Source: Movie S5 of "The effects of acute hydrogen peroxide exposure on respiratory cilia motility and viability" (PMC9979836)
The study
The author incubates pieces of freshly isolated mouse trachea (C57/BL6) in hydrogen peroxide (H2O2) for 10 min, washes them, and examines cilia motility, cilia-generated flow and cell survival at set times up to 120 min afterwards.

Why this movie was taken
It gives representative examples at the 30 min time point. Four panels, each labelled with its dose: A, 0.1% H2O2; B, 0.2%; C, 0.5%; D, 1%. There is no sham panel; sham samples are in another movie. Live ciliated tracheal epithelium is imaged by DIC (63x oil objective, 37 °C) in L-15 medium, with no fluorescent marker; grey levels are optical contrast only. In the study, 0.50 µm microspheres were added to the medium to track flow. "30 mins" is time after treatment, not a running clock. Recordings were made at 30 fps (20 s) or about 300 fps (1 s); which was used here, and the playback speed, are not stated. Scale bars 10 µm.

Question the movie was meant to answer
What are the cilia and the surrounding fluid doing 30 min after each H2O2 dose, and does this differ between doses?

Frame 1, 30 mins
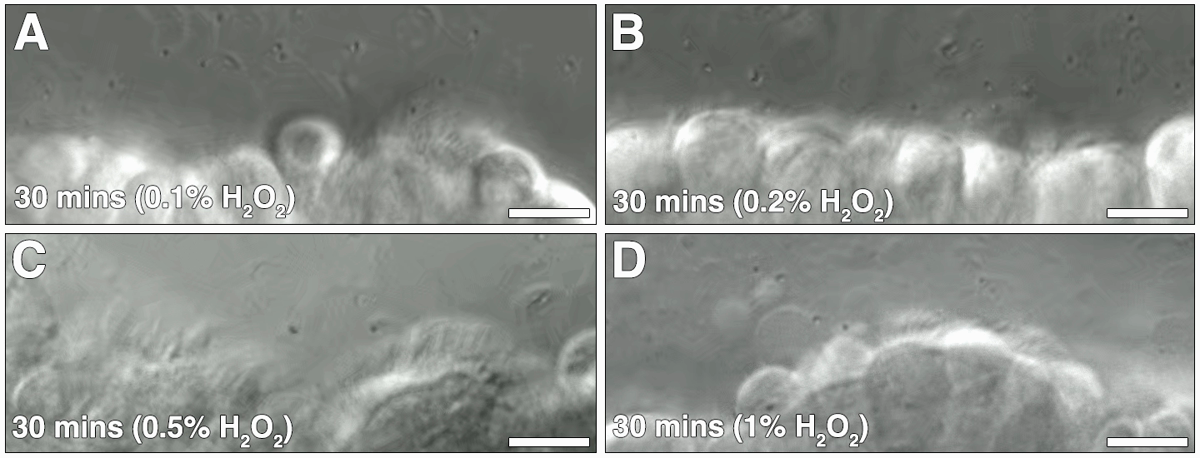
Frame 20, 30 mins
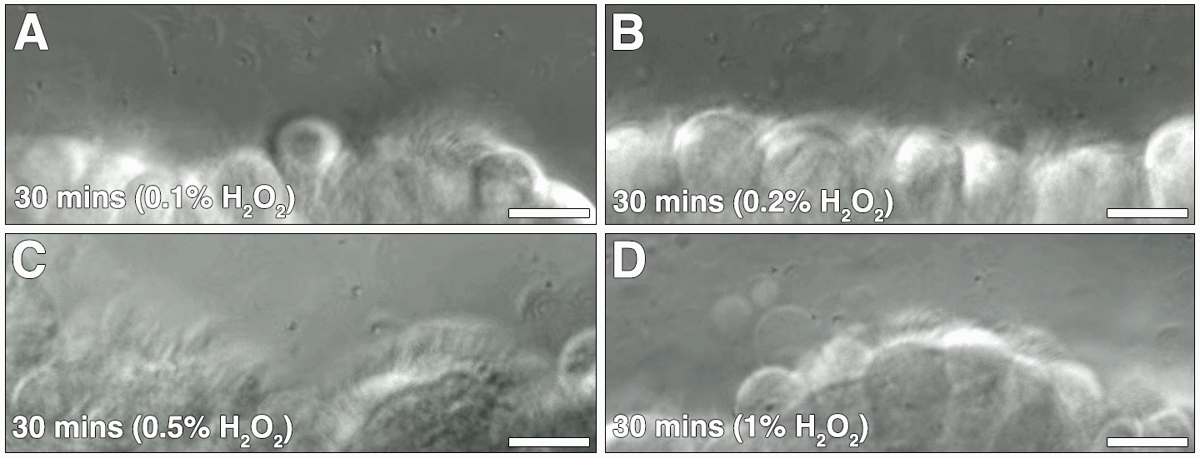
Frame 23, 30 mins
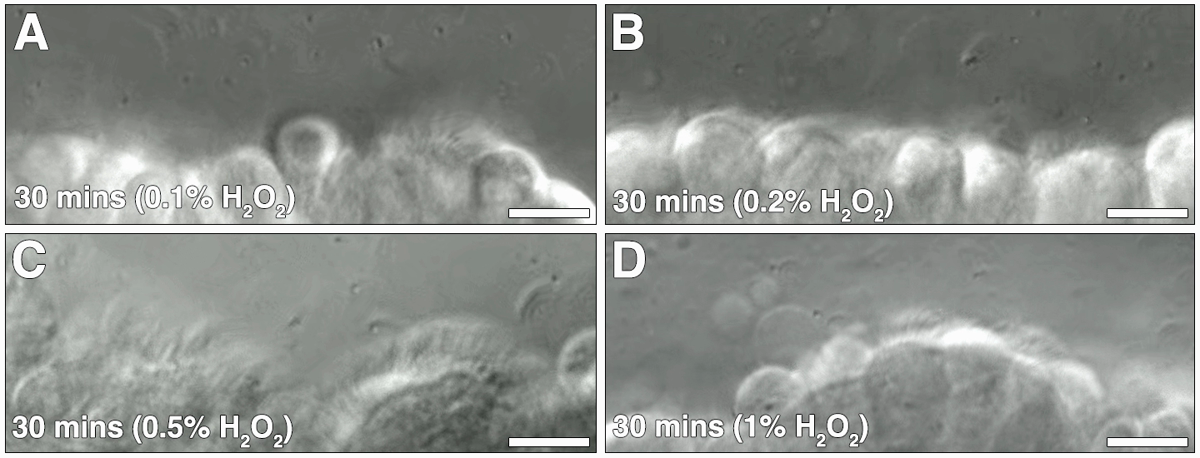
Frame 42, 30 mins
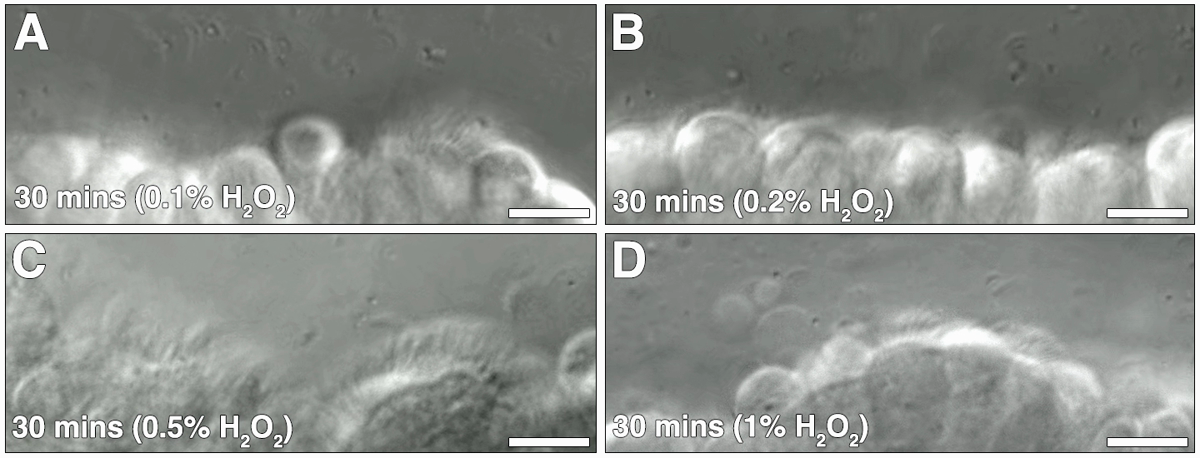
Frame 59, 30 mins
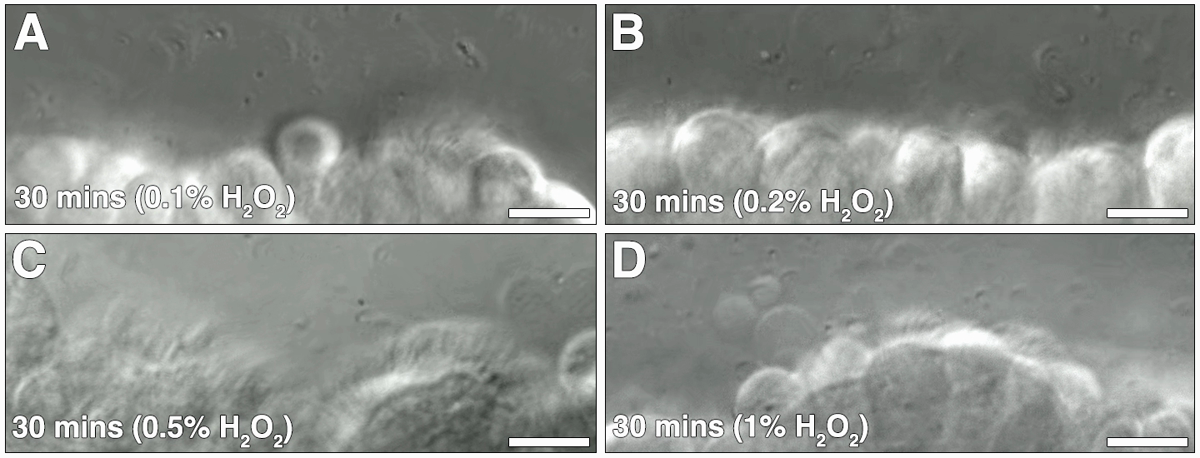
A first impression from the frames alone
One particle clump speeds up several-fold as it nears the epithelium and the beating tuft. The frames show what looks like the same loose clump moving about 2 µm over frames 1-20, about 5 µm over 20-42, and at least as fast per frame afterwards until it passes over the right-hand cell. Estimated by eye, its pace rises from about 0.1 to 0.3-0.4 µm per frame. Uniform drift of the medium should give a constant pace. A gain in speed with approach suggests a flow gradient set up by cilia, which would address the unresolved choice between pumping and bulk drift. The average over all particles hides this. That cilia cause it is inference.

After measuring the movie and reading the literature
One drifting clump speeds up near beating cilia
In the 0.2% peroxide panel one clump really does speed up about fivefold as it drifts down towards a cell with beating cilia, but only 1 of 11 automatically tracked particles near that cell was comparably fast, so a flow gradient made by the cilia is not established.

After a brief peroxide exposure mouse tracheal cilia partly recover, and the question is whether they pump again. The first reader picked one loose clump at 0.2% that seemed to speed up as it came down towards a beating tuft, and suggested a flow gradient made by the cilia.

The needed population test came out against that idea, though weakly. Only 1 of 11 automatic tracks near the tuft reached 0.3 µm per frame, and it is probably a particle already followed by hand. The median near the tuft is 0.129 against 0.157 elsewhere (p 0.44), and no speed profile with height could be recovered. Particle depth and a drift control from the same chamber are not available.

The motion itself is real, for one clump. It is one continuous object. Its horizontal speed rises from about 0.08 to 0.39 µm per frame while it comes about 8 µm closer to the tissue. The tissue does not shift, and the repeated frames lie later in the file. None of 130 other long tracks in six panels gains as much, though most are shorter.

A change in bulk flow alone does not explain it. The field begins slowly, 0.13 rising to 0.22 over the first 20 frames, but falls to about 0.125 by frames 61-70, when the clump is near its fastest. One other particle crossed the same region early at 0.33-0.35, and a second sped up beside the tuft. Yet a third slowed to nothing close to where the clump was fast, and a fourth was irregular. Four hand-guided particles thus give a mixed answer.

The picture of quiet domed cells beside one beating tuft does not hold: frame-to-frame activity is as high at two sites on the left. The fluid turns upward beyond the tuft, following the tissue contour. The clump changes focus and a defocused ring beside it lags, so movement in depth into a faster layer is a serious rival.

My reading is faster local fluid over the right-hand cell (about 0.40), then a depth change (0.30), chance or selection (0.20) and field-wide change (0.10). Acceleration of one clump is seen; that cilia cause it is untested.

The paper does not report this. It plots sample averages: at 0.2% and 30 min velocity is near Brownian while directionality has partly recovered. Beads moving faster nearer beating cilia are established in human nasal cells (PMC5510807). What remains is one real track. Many beads per field, with depth known and a tissue-free drift control, would settle it.

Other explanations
1. Depth change (about 0.30): the clump moved through the focal depth into a faster layer. For: it goes from sharp to blurred, and a defocused ring beside it lags (mostly 0.15-0.30 v 0.39). Against: low1 is also fast there. Depth was not measured, and this can combine with the main reading.
2. Chance, Brownian steps or selection of one track (about 0.20). For: 10 of 11 near-tuft tracks are ordinary; the track was picked by eye. Against: a smooth rise over 73 frames, outside the 130-track range.
3. Whole-field speed change as the main cause (about 0.10). For: field speed rises from 0.13 to 0.22 over the first 20 frames (kymographs). Against: the field falls to 0.125 in frames 61-70 while the clump is at 0.39.
4. Different clumps joined, stage drift or repeated frames: excluded by checks.

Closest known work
Nearest: PMC5510807 (opened at passages): 195 beads above human nasal ciliated edges; faster nearer the cilia, parabolic profile. Same: tracer speed higher near a beating edge. Different: human brushings, many beads, no peroxide. What is left as new: only one accelerating clump after peroxide, with no gradient shown across particles, so nothing new in mechanism. PMC5510810 (abstract only): the matching model. PMC5678121 (abstract only): particle tracking of cilia-driven flow over injured Xenopus skin. PMC8008965 (abstract only): directional flow in mouse trachea. PMC9979836 (source, opened).

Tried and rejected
Lag-4 cross-correlation by height and time: too noisy, with isolated impossible values, no profile. Automatic tracks by height, time and nearness to the tuft: no difference. The 0.2% map in a check shows 0.262 at x 1000-1060, y 40-75, but the clump was not excluded there, so it is not counted as support. Only 1 near-tuft track falls before frame 50 and most tracks are short, so the negative is weak; as a positive control the tracker registers clump fragments at 0.27-0.40 in 5 of 8 segments and 0.18-0.32 in the rest. Sham: low band of the 60 min panel 0.62, 1.04, 0.66 along x; no consistent rise towards the surface. Another upper particle also rose from 0.085 to 0.257 between frames 5-15 and 15-25, in step with the field. Checks failed (movies not yet opened).

